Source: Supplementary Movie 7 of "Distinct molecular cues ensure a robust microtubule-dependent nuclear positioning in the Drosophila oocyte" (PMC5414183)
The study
The authors film living Drosophila egg chambers, dissected and cultured in a micro chamber, to study the forces and molecules that control where the oocyte nucleus lies. The nucleus is known to change position in the oocyte around stages 6 to 7 of oogenesis. They use genetics and laser ablation to test this.

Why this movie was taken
It belongs to a set in which a two-photon femtosecond laser (860 nm, 40 ms per target, ablated spot about 0.5 µm wide and 1 µm deep) is aimed at different places in the oocyte. Here the pulses are aimed directly at the nucleus. Green is Fs(2)Ket-GFP, marking the nuclear envelope; red is PH-PLCδ1-RFP, marking the plasma membrane. Single panel. The printed clock runs from 0 h to 10 h; long-term imaging was by spinning disk confocal. The frame interval, scale and orientation are not given for this movie.

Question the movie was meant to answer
What happens to the oocyte nucleus, including its position, over the hours after laser pulses are aimed directly at it?

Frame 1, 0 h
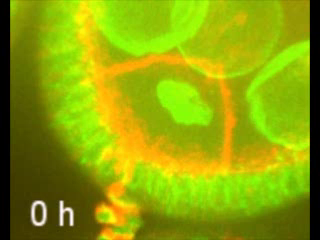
The oocyte is the posterior-most germline cell of this egg chamber, linked to nurse cells through ring canals and enclosed by follicle cells. The columnar follicular epithelium curves around it, and a stalk leaves the chamber at what is probably its posterior pole. PH-PLCδ1-RFP outlines the oocyte. Its anterior membrane is an angular boundary with an upper wall and a side wall, both facing large nurse cell nuclei rimmed by Fs(2)Ket-GFP, the fly importin-β; each wall meets the follicle-facing cortex at an anterior corner.

From other work, a signal from posterior follicle cells reorganises oocyte microtubules. The nucleus is centred by stage 6B, then takes about two hours to reach an anterior corner (PMC10814754), where it specifies dorsal fate through local gurken expression. Microtubules from centrosomes behind it and from its own envelope push it. Hitting the nucleus itself asks whether it can still be moved and anchored when damaged.

At present the oocyte nucleus lies near the centre, docked nowhere, as expected before migration. It is lobed and angular, whereas unablated oocyte nuclei in this study start round and rimmed, so injury probably deformed it, although the frame does not show the pulses. Ket-GFP appears to fill it, but the signal is saturated, so the interior cannot be read. The oocyte membrane appears continuous, so any injury seems confined.

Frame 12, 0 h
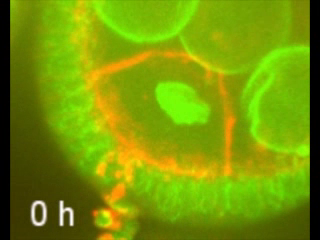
The oocyte nucleus is essentially holding still: over the first half hour it keeps its place in the cytoplasm and its lobed outline, with no net approach to either wall of the anterior membrane. That fits known migration, which takes about two hours (PMC10814754) and follows a phase near the centre, so it does not show that the pulses blocked movement.

The nucleus also keeps its Ket-GFP. The signal stays sharply bounded and much brighter than the cytoplasm, so the envelope is probably intact enough, or already resealed, to prevent gross loss, although importin-β bound inside could persist despite small leaks. Much of the nucleus is still saturated, so folds inside it would be hidden. The oocyte membrane stays continuous, and the nurse cell nuclei remain rimmed.

The membrane line thins as both markers fade from saturation, which need not mean remodelling, while the changing nurse cell envelopes suggest that the plane also shifts a little. The lobed outline survives these changes, which makes a grazing section less likely as its cause. Damage remains plausible, but microtubule pushing could also indent the envelope.

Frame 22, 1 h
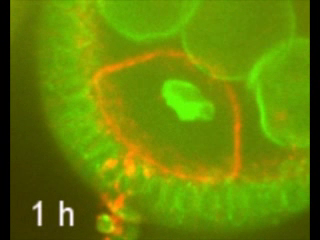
The oocyte nucleus still is not migrating. The oocyte and its nucleus shift together, so its spacing from the upper anterior wall is nearly unchanged, while the gap to the side wall has widened slightly because that membrane now bows outward. An hour is still too short to call this a block.

Ket-GFP within the nucleus is no longer uniform as saturation eases: the posterior-facing body stays bright, while the anterior-side lobes have dimmer interiors bounded by thin rims. This suggests an envelope folded or thickened on the posterior-facing side, or importin-β held there, with a more normal rim elsewhere. The pattern was probably present but hidden before, so it is not evidence that the nucleus has just deflated, and its profile is only about a tenth smaller. Nurse cell envelopes dim too, so bleaching or focus explains some of the loss, and gross leakage is not shown.

The oocyte membrane remains continuous and the follicular epithelium intact, so the cell has survived. The bowed membrane could reflect growth or pressure, but a changed optical plane is possible.

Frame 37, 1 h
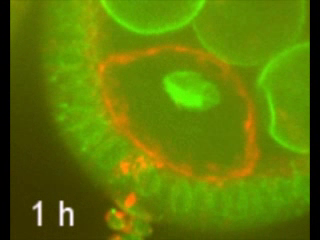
The oocyte nucleus smooths its outline slightly. Its waist becomes shallower, and the dim, thin-rimmed lobe nearest the nurse cells blends with the rest into one ovoid. The nuclear profile grows by less than a tenth, and only back to its size in the first hour, so refilling is not shown. Relaxed microtubule pushing, a slight turn or a different section would do the same, and fading saturation makes the dim lobe easier to see.

Ket-GFP now stands out as a crescent on the posterior-facing side, while the rest is dimmer but still brighter than the cytoplasm. This could be folded envelope or locally enriched importin-β, and it argues against gross leakage. In other work the posterior hemisphere of this nucleus is also the side richer in microtubule nucleation sites (PMC10814754), so forces could concentrate there.

The nucleus has also moved slightly: its gap to the upper anterior wall narrows while the cytoplasm behind it widens. That direction fits a push from behind, but the oocyte outline broadens and rounds too, and nurse cell sections change, so growth or focus could account for such a small step.

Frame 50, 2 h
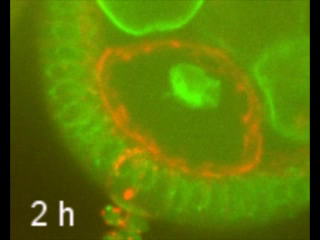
The oocyte nucleus is changing shape without travelling. It and the anterior membrane shift together, so the gap between them is almost unchanged, and the small approach toward the upper wall has not continued.

The ovoid outline has not held either: the end facing the side nurse cell becomes angular and notched again, between one time point and the next. The nuclear profile is no smaller, so this is a local change of outline rather than shrinkage. A soft envelope buckled by microtubule pushing or cytoplasmic flow could do it. The nurse cell envelopes and oocyte cortex change over the same interval, so a new optical plane may instead have exposed a fold already there.

Ket-GFP remains well above the cytoplasm, still brightest on the posterior-facing side, so gross loss is not evident. A faint wisp beside that bright side could be a membrane fold or small leak.

PH-PLCδ1-RFP splits into inner patches and an outer line along the nurse-cell-facing cortex, suggesting membrane folds or an oblique section, while the oocyte stays enclosed.

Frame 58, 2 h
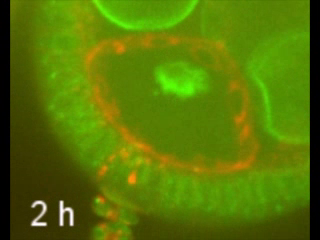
The oocyte nucleus becomes flatter and more ragged without travelling. It shifts together with the oocyte, and its gaps to the upper and side walls of the anterior membrane do not close. A notch appears on its posterior-facing side, then the whole profile shortens and loses about an eighth of its area. Ket-GFP gathers into a bright, irregular band there, with a dimmer pocket toward the anterior. A damaged envelope that has lost some volume would probably fold this way, and pushing by microtubules from behind could help. A slight turn of the nucleus or a changed optical plane could also contribute, since the neighbouring nurse cell nucleus loses its dent at the same time.

The wisp beside the nucleus now resolves as a small Ket-GFP speck. It may be an envelope fragment or bleb, but unablated oocytes in this study also carry such specks, so it need not come from the laser. The rest of the cytoplasm stays dim, so gross leakage is still not shown.

PH-PLCδ1-RFP forms small loops along the anterior and side cortex, probably membrane folds, while the oocyte outline remains closed.

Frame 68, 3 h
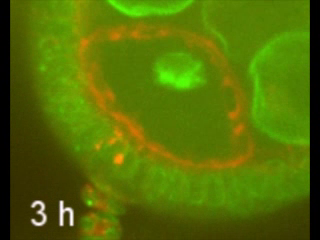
The oocyte nucleus shows two zones, still with little net travel. Toward the anterior it forms a dim dome bounded by a thin Ket-GFP rim; its posterior-facing side holds a compact bright band with an oblique strand running from it. The dome suggests that part of the envelope is closed, while the band is probably folded envelope or importin-β held on nuclear contents. The nuclear profile dips a little and then returns to its earlier size, so the nucleus is not simply continuing to shrink.

The gap to the upper anterior wall changes little. The side wall comes somewhat closer, but mainly because the oocyte's angular shoulder rounds inward, so this is weak evidence for pushing.

The Ket-GFP speck is no longer seen; it may have drifted out of plane or dispersed. The oocyte outline stays closed. Changing nurse cell nuclear sections leave a different plane possible.

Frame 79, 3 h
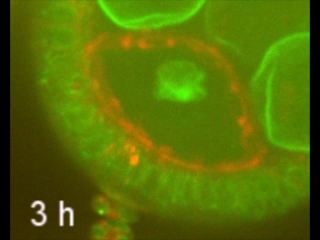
The oocyte nucleus changes its internal pattern and becomes somewhat rounder, still without migrating. Its Ket-GFP band first gathers into a shallow crescent with pointed ends. The dim anterior dome then deepens while the band shrinks to a small posterior-facing bright patch. The nurse cell envelopes stay bright or brighten, so bleaching alone does not explain the dimmer band. Folded envelope may be spreading into the dome, but the nuclear profile grows by less than a tenth, so refilling is not established; a rotated nucleus or a different section could look similar.

The gap to the upper anterior wall is about the same, and the nucleus ends slightly farther from the side wall, while the cytoplasm behind it shortens with the oocyte outline. That is not what net forward pushing would give.

Nurse cell nuclei also show infolded envelopes now. Unablated egg chambers in this study develop the same dents in culture, so folding alone is not proof of laser damage. The oocyte cortex remains closed.

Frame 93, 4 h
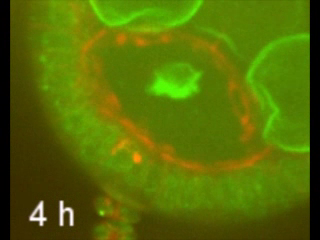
The oocyte nucleus flattens again, and it still is not migrating. Its Ket-GFP gathers into a thick, bright band on the posterior-facing side, with a pointed horn rising on the side facing the nurse cell. The thin-rimmed anterior dome becomes shallower, so the nucleus ends flatter and slightly broader, with a profile about a tenth smaller: the deeper dome of the last hour was therefore transient. Nurse cell envelopes do not brighten to match, so the band probably reflects envelope folding together or importin-β concentrating on compacted contents, although a rotated nucleus could look similar. Changes this small and reversible fit a soft, flexing nucleus better than steady loss of volume.

Early on, a short Ket-GFP tail extends from the band into the cytoplasm toward the follicle cells, then disappears by the next time point. This may be a fold pulled out by microtubules or flow, or a small herniation; the surrounding cytoplasm stays dim, so gross leakage is not shown.

The gap to the upper anterior wall widens slightly, giving no sign of a net push toward it. Both neighbouring nurse cell nuclei dent deeply yet stay rimmed, as they do in unablated chambers.

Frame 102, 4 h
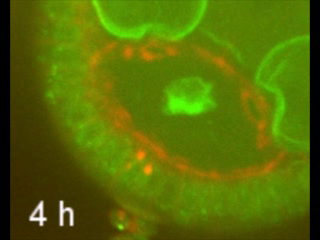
The oocyte nucleus is still carried along with its cell rather than clearly migrating through it. Nucleus and tissue shift together by nearly the same amount, and the gap to the side wall barely changes. The gap to the upper wall widens slightly and the cytoplasm toward the follicle cells shortens, but part of that is the oocyte outline, so this is not firm evidence of a push.

The nucleus relaxes slightly: its thin-rimmed anterior dome deepens, its width shrinks a little, and the horn softens into a dimmer, ragged edge. The Ket-GFP band stays bright on the posterior-facing side, but becomes blockier. A soft envelope that flexes back and forth fits this better than steady collapse or recovery. A small rotation could look the same.

Both nurse cell nuclei keep dents beside loops of PH-PLCδ1-RFP membrane, and the upper notch sharpens. Local pressure from that membrane or a ring canal might indent them, though this is a guess.

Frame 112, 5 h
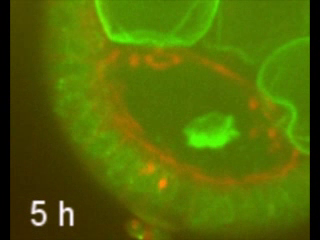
The oocyte nucleus is now moving through its cell, the first clear travel in the movie. It starts slowly and speeds up, covering more ground at each successive time point, about 15 min apart, and moving much farther than the oocyte itself shifts. The gap to the upper anterior wall widens by well over half, while the gaps to the follicle-facing cortex and to the side nurse cell shrink. This brings it closer to the corner where the anterior membrane's side wall meets that cortex. Such a corner is a normal destination: in other work the nucleus can settle anywhere around the anterior rim (PMC10814754). The nucleus is therefore mobile despite its misshapen envelope, so the earlier stillness was not a permanent block.

Microtubules pushing from behind would fit, but nothing here labels them, and cytoplasmic flow remains possible. The plane may shift a little, as nurse cell dents also change and the side membrane loop breaks into spots, but the upper membrane loop stays recognisable throughout.

The nucleus stays flattened and jagged, its Ket-GFP band on the follicle-facing side, with a horn rising again toward the side nurse cell. It is being displaced with little change in size.

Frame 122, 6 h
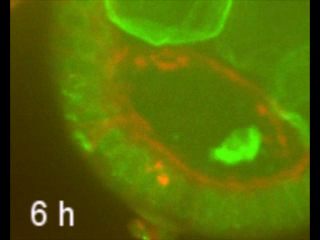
The oocyte nucleus keeps travelling toward the corner between the side nurse cell and the follicle-facing cortex. It advances at each of the two new time points by amounts similar to those just before, well beyond the shift of the surrounding tissue, so the travel is sustained. Its gap to the follicle-facing cortex shrinks further and the corner comes nearer, but it has not docked and is not yet touching either membrane in this plane. Continued movement in one direction for an hour fits active migration better than random drift, with microtubule pushing from behind a likely cause, although flow is not excluded. The side nurse cell's envelope fades and loses its dent at the end, so the plane probably changed, but the upper anterior membrane loop persists, so this alone is unlikely to explain the displacement.

The nucleus also tilts or refolds as it moves. Its flat Ket-GFP band becomes a cup as the horn thickens along the leading side, leaving the dim dome facing the trailing cytoplasm. Rotation, or envelope gathering at the front, could produce this. Its profile is a little smaller and still angular, so a normal shape is not needed for transport.

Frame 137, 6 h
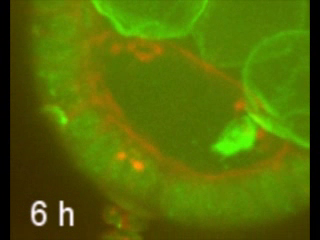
The oocyte nucleus has now reached the anterior membrane's side wall, and its leading horn appears to touch it between two PH-PLCδ1-RFP patches. It slows as it closes this gap, advancing less at each time point than at its fastest, while its distance to the follicle-facing cortex hardly changes. It has arrived close to the corner without fully entering it. From first clear travel to contact takes a little under two hours, similar to the roughly two hours reported for normal migration (PMC10814754). Continued pushing by microtubules would explain this, and a misshapen nucleus evidently can still be carried.

The nurse cell contributes too: its large nucleus comes further into view, its folded envelope pressed against the same border. That bulge, or a changed plane, may exaggerate the contact. Contact is also not yet anchoring, which requires the nucleus to stay.

The nucleus narrows into a wedge, and Ket-GFP fills much of its former dim dome. Compression against the membrane or tilting could cause this; it does not look like reinflation.

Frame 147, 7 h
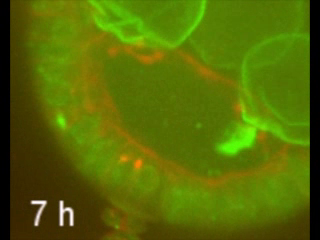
The oocyte nucleus has stopped advancing and is staying against the membrane facing the side nurse cell. Its leading end remains between the same two PH-PLCδ1-RFP patches, while the gap to the follicle-facing cortex widens slightly, mainly because that cortex bows outward. Holding its place after arrival is the first sign of retention, though it could reflect anchoring, continued pushing by microtubules or simple trapping beside the bulging nurse cell, and one interval cannot separate these.

The nucleus also thins into an oblique bar: Ket-GFP concentrates along the follicle-facing side and its anterior shoulder dims. This fits a soft envelope folding down against the membrane, so the filled look it had on arrival did not last. A Ket-GFP speck becomes clearer in the cytoplasm behind it, without general brightening. It could be a shed envelope fragment, but unablated oocytes in this study carry similar specks, so a pre-existing importin-β-bearing membrane is at least as likely.

Both nurse cell nuclei change their folds too, the upper becoming strongly pleated, so tissue deformation or a shifted plane may contribute.

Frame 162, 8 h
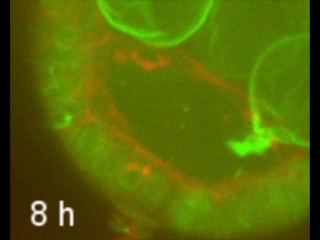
The oocyte nucleus stays at the membrane facing the side nurse cell for a second interval, which strengthens the case for retention. As the egg chamber shifts, the nucleus moves with the nearby PH-PLCδ1-RFP patches and does not slip back into the cytoplasm, while its gap to the follicle-facing cortex widens slightly. Anchoring to the anterior cortex or continued microtubule pushing would both do this, and trapping by the nurse cell is still possible.

The nucleus flattens in earnest here. A small dim pocket opens behind its leading end, then closes as the body becomes a ragged bar clearly thinner than the nucleus that arrived, with its leading end pressed into the contact. The nurse cell envelope is drawn to a point there, and the two Ket-GFP signals run together. Tight apposition or overlap in depth probably explains this; it does not show fusion.

The upper nurse cell nucleus loses its pleats and rounds up, whereas the oocyte nucleus remains flattened. Small Ket-GFP specks persist in the cytoplasm, as they do in unablated oocytes, and there is still no general brightening.

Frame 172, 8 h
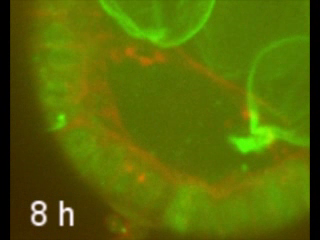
The oocyte nucleus is still held against the membrane facing the side nurse cell, now for a third interval. It keeps its place beside the nearby PH-PLCδ1-RFP patches, and its gap to the follicle-facing cortex barely changes. Meanwhile the two Ket-GFP specks in mid-cytoplasm disappear from their former positions and faint specks show elsewhere, so small bodies are probably drifting or leaving the plane while the nucleus stays put. That favours retention over free drift, but does not separate cortical anchoring from microtubule pushing or trapping by the nurse cell.

The nucleus remains collapsed. Its free end stays a bright, pointed wedge, while Ket-GFP at the contact becomes a rounder, dimmer lobe overlapping PH-PLCδ1-RFP. This could be oocyte envelope folding against the membrane or the nurse cell's drawn-out tip; their boundary is not resolved. The upper nurse cell nucleus dents sharply, then partly smooths, so its earlier rounding was temporary and does not mark recovery.

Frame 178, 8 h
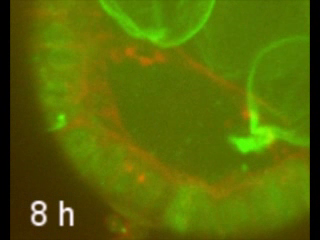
The oocyte nucleus shows no change: it stays flattened against the membrane facing the side nurse cell, with its bright Ket-GFP wedge, the overlapping lobe at the contact and the small speck toward the follicle cells all in place. The nurse cell folds and PH-PLCδ1-RFP patches are equally static, and even the drifting cytoplasmic specks stand still. This stretch repeats a single time point, so it adds no independent evidence for anchoring.

The follicular epithelium holds one compact, comma-shaped Ket-GFP body at its outer edge, much brighter than the neighbouring follicle cell nuclei. It may be a condensed nucleus in a dying or squeezed cell, but this is a guess, and nothing here links it to the laser.

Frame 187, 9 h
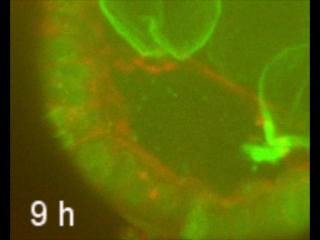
The oocyte nucleus stays held against the membrane facing the side nurse cell, and this time the tissue does move, so the interval is new evidence for retention. Nucleus, neighbouring PH-PLCδ1-RFP patch and nurse cell tip shift together, with little change in the gap to the follicle-facing cortex. Cortical anchoring, continued microtubule pushing and trapping by the nurse cell all remain possible.

The nucleus is still a flat wedge with no clear sign of reinflation. The rounder lobe at the contact narrows, and the nurse cell envelope now meets it as a sharp point, consistent with a tight pinch between the two.

The Ket-GFP speck on the follicle-facing side comes closer to the nucleus and dims, another appears briefly beside the contact, and several emerge in the anterior cytoplasm. Unablated oocytes in this study contain many such bodies, so they are more likely mobile importin-β-bearing membranes than laser debris. One candidate is annulate lamellae, pore-bearing membrane sheets known in animal oocytes (PMC4967450), but this is a guess. The cytoplasm does not brighten generally.

The bright follicular body opens into a loop, then fades into patches, which weakens my condensed-nucleus guess.

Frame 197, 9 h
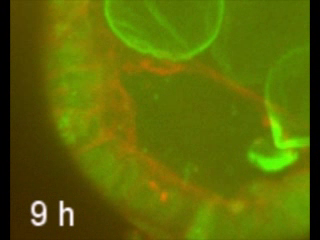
The oocyte nucleus is opening partway from its collapsed wedge while staying beside the nurse cell tip. Its ragged Ket-GFP bar becomes a smooth crescent on the follicle-facing side, and a dim pocket bounded by a faint rim appears toward the anterior, much like the dome at 3 to 4 h. Unfolding of a soft envelope with some refilling would do this, but the upper nurse cell nucleus loses its point and rounds up too, so a new plane or a shared change in tissue pressure is possible.

The nurse cell envelope now resolves as a separate sharp corner next to the crescent. That argues against fusion, and suggests that the overlapping lobe I described at the contact was partly nurse cell envelope.

The nucleus shifts with the nurse cell tip and nearby PH-PLCδ1-RFP patch, but settles slightly closer to the follicle-facing cortex, so it is retained with some slack. The Ket-GFP speck beside it moves toward its free end, then is lost, without general cytoplasmic brightening.

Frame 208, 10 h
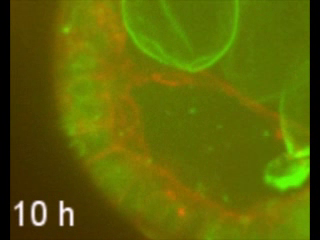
The oocyte nucleus stays at the membrane facing the side nurse cell as its envelope opens further. The whole chamber shifts, and the nucleus travels with the nurse cell tip and PH-PLCδ1-RFP patch rather than slipping back. Its far wall reaches somewhat farther from that patch, toward the follicle-facing side, as it opens. Anchoring, continued microtubule pushing and trapping remain unseparated.

The anterior pocket deepens and its thin Ket-GFP rim becomes more complete, so the crescent now forms the follicle-facing wall of a small, closed-looking nucleus. Partial refilling would do this, but the nurse cell's corner thins at the same time, so a new plane could contribute. The field edge cuts the nucleus, so its full size cannot be judged.

More Ket-GFP specks scatter through the cytoplasm, without general brightening. Since unablated oocytes carry them too, they are probably importin-β-bearing membranes rather than proof of shedding.

Over 10 h, then, a misshapen nucleus waited near the centre for almost 5 h, migrated in a little under 2 h and stayed. A normal shape does not seem necessary for transport, and the travel itself took about the normal time; whether the wait was lengthened would need stage-matched unablated oocytes.

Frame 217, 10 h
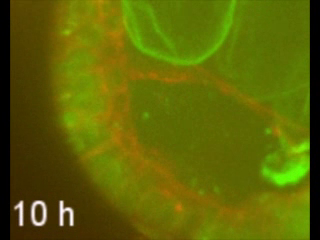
The oocyte nucleus ends the movie still held at the membrane facing the side nurse cell. At the one new time point it shifts slightly together with the neighbouring PH-PLCδ1-RFP patch, keeping about the same gap to the follicle-facing cortex. Most of the side nurse cell's envelope drops out of view, leaving a short stub and a bright strip at the contact. The nucleus does not slip back, which slightly weakens simple trapping by the nurse cell tip, but that envelope may only have left the plane. Cortical anchoring and continued microtubule pushing remain unseparated.

The nucleus keeps its dim, thin-rimmed anterior pocket and bright follicle-facing Ket-GFP crescent. The partial opening has therefore neither advanced clearly nor reversed, and full refilling is not shown. Several mid-cytoplasmic specks vanish and one appears near the far anterior corner, while the speck beside the contact stays, perhaps tethered there.

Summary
The oocyte nucleus, although misshapen, stays near the centre for almost 5 h, then migrates in a little under 2 h and is retained. In other work, oocyte microtubules push the centred nucleus to an anterior corner in about two hours (PMC10814754), where gurken expression sets dorsal fate. At 0 h the nucleus is undocked and lobed, with Ket-GFP saturated. As saturation eases, a bright posterior- or follicle-facing band shows beneath a dim, thin-rimmed dome. Through 4 h the outline flexes, but the nuclear profile changes by only about a tenth at a time, so neither full collapse nor refilling is shown, and its position in the oocyte barely changes. From about 5 h it moves steadily, much farther than the surrounding tissue, covering about its own length, and slows as it reaches the anterior membrane beside the side nurse cell by late 6 h. From 7 to 10 h it stays there, moving with a nearby PH-PLCδ1-RFP patch as the chamber shifts. It flattens strongly by 8 h, to roughly half its thickness on arrival, then opens partway by 9 to 10 h. The oocyte stays enclosed, and its cytoplasm does not brighten generally. Continued pushing, cortical anchoring and trapping beside the nurse cell could each explain the retention.

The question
The movie answers this for one egg chamber. After the stated ablation, the nucleus is irregular but still migrates to the anterior membrane, near its junction with the follicle-facing cortex, and stays. The 0 and 4 h frames show it undocked, 5 h shows it under way, late 6 h shows contact, and 10 h shows it still there, cut by the field edge. A normal shape therefore seems unnecessary for transport or retention. Unablated nuclei in the same study start round and rimmed, so the shape probably reflects the pulses. In companion movies with pulses around or behind the nucleus, it is also misshapen but does not reach a corner in the time shown, so a distorted shape alone does not decide the outcome. This fits a force that comes largely from around or behind the nucleus and survives a hit on it, but the movie shows neither the pulses nor the microtubules. The travel time is near normal; whether the 5 h wait is a delay is unknown, because the starting stage is not fixed.

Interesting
1. The nucleus keeps its bright Ket-GFP zone mostly toward the posterior or follicle side, even during travel. This could be folded envelope, compacted contents or a side loaded by microtubules, since the posterior hemisphere normally has more nucleation sites (PMC10814754). The asymmetry is fairly certain, its cause uncertain. Lamin, chromatin and centrosome markers, imaged in full stacks with and without colchicine, would test it.

2. Small Ket-GFP specks become more visible late, mostly after 6 h, some drifting and one lingering near the contact. Unablated oocytes carry many from the start, so they are probably not laser debris. They may be annulate lamellae or other importin-β-bearing membranes, which is a guess. Co-labelling nucleoporins and lamin, and counting specks in ablated and unablated oocytes, would test this.

3. Nurse cell nuclei dent and refold repeatedly, and the side one draws to a point at the oocyte nucleus around 8 to 9 h. Unablated chambers develop similar dents in culture, so the laser is not needed for them. Tissue pressure or forces across the shared border could cause the pointed contact. Three-dimensional imaging with a ring canal marker, plus ablation of that border, would test it.

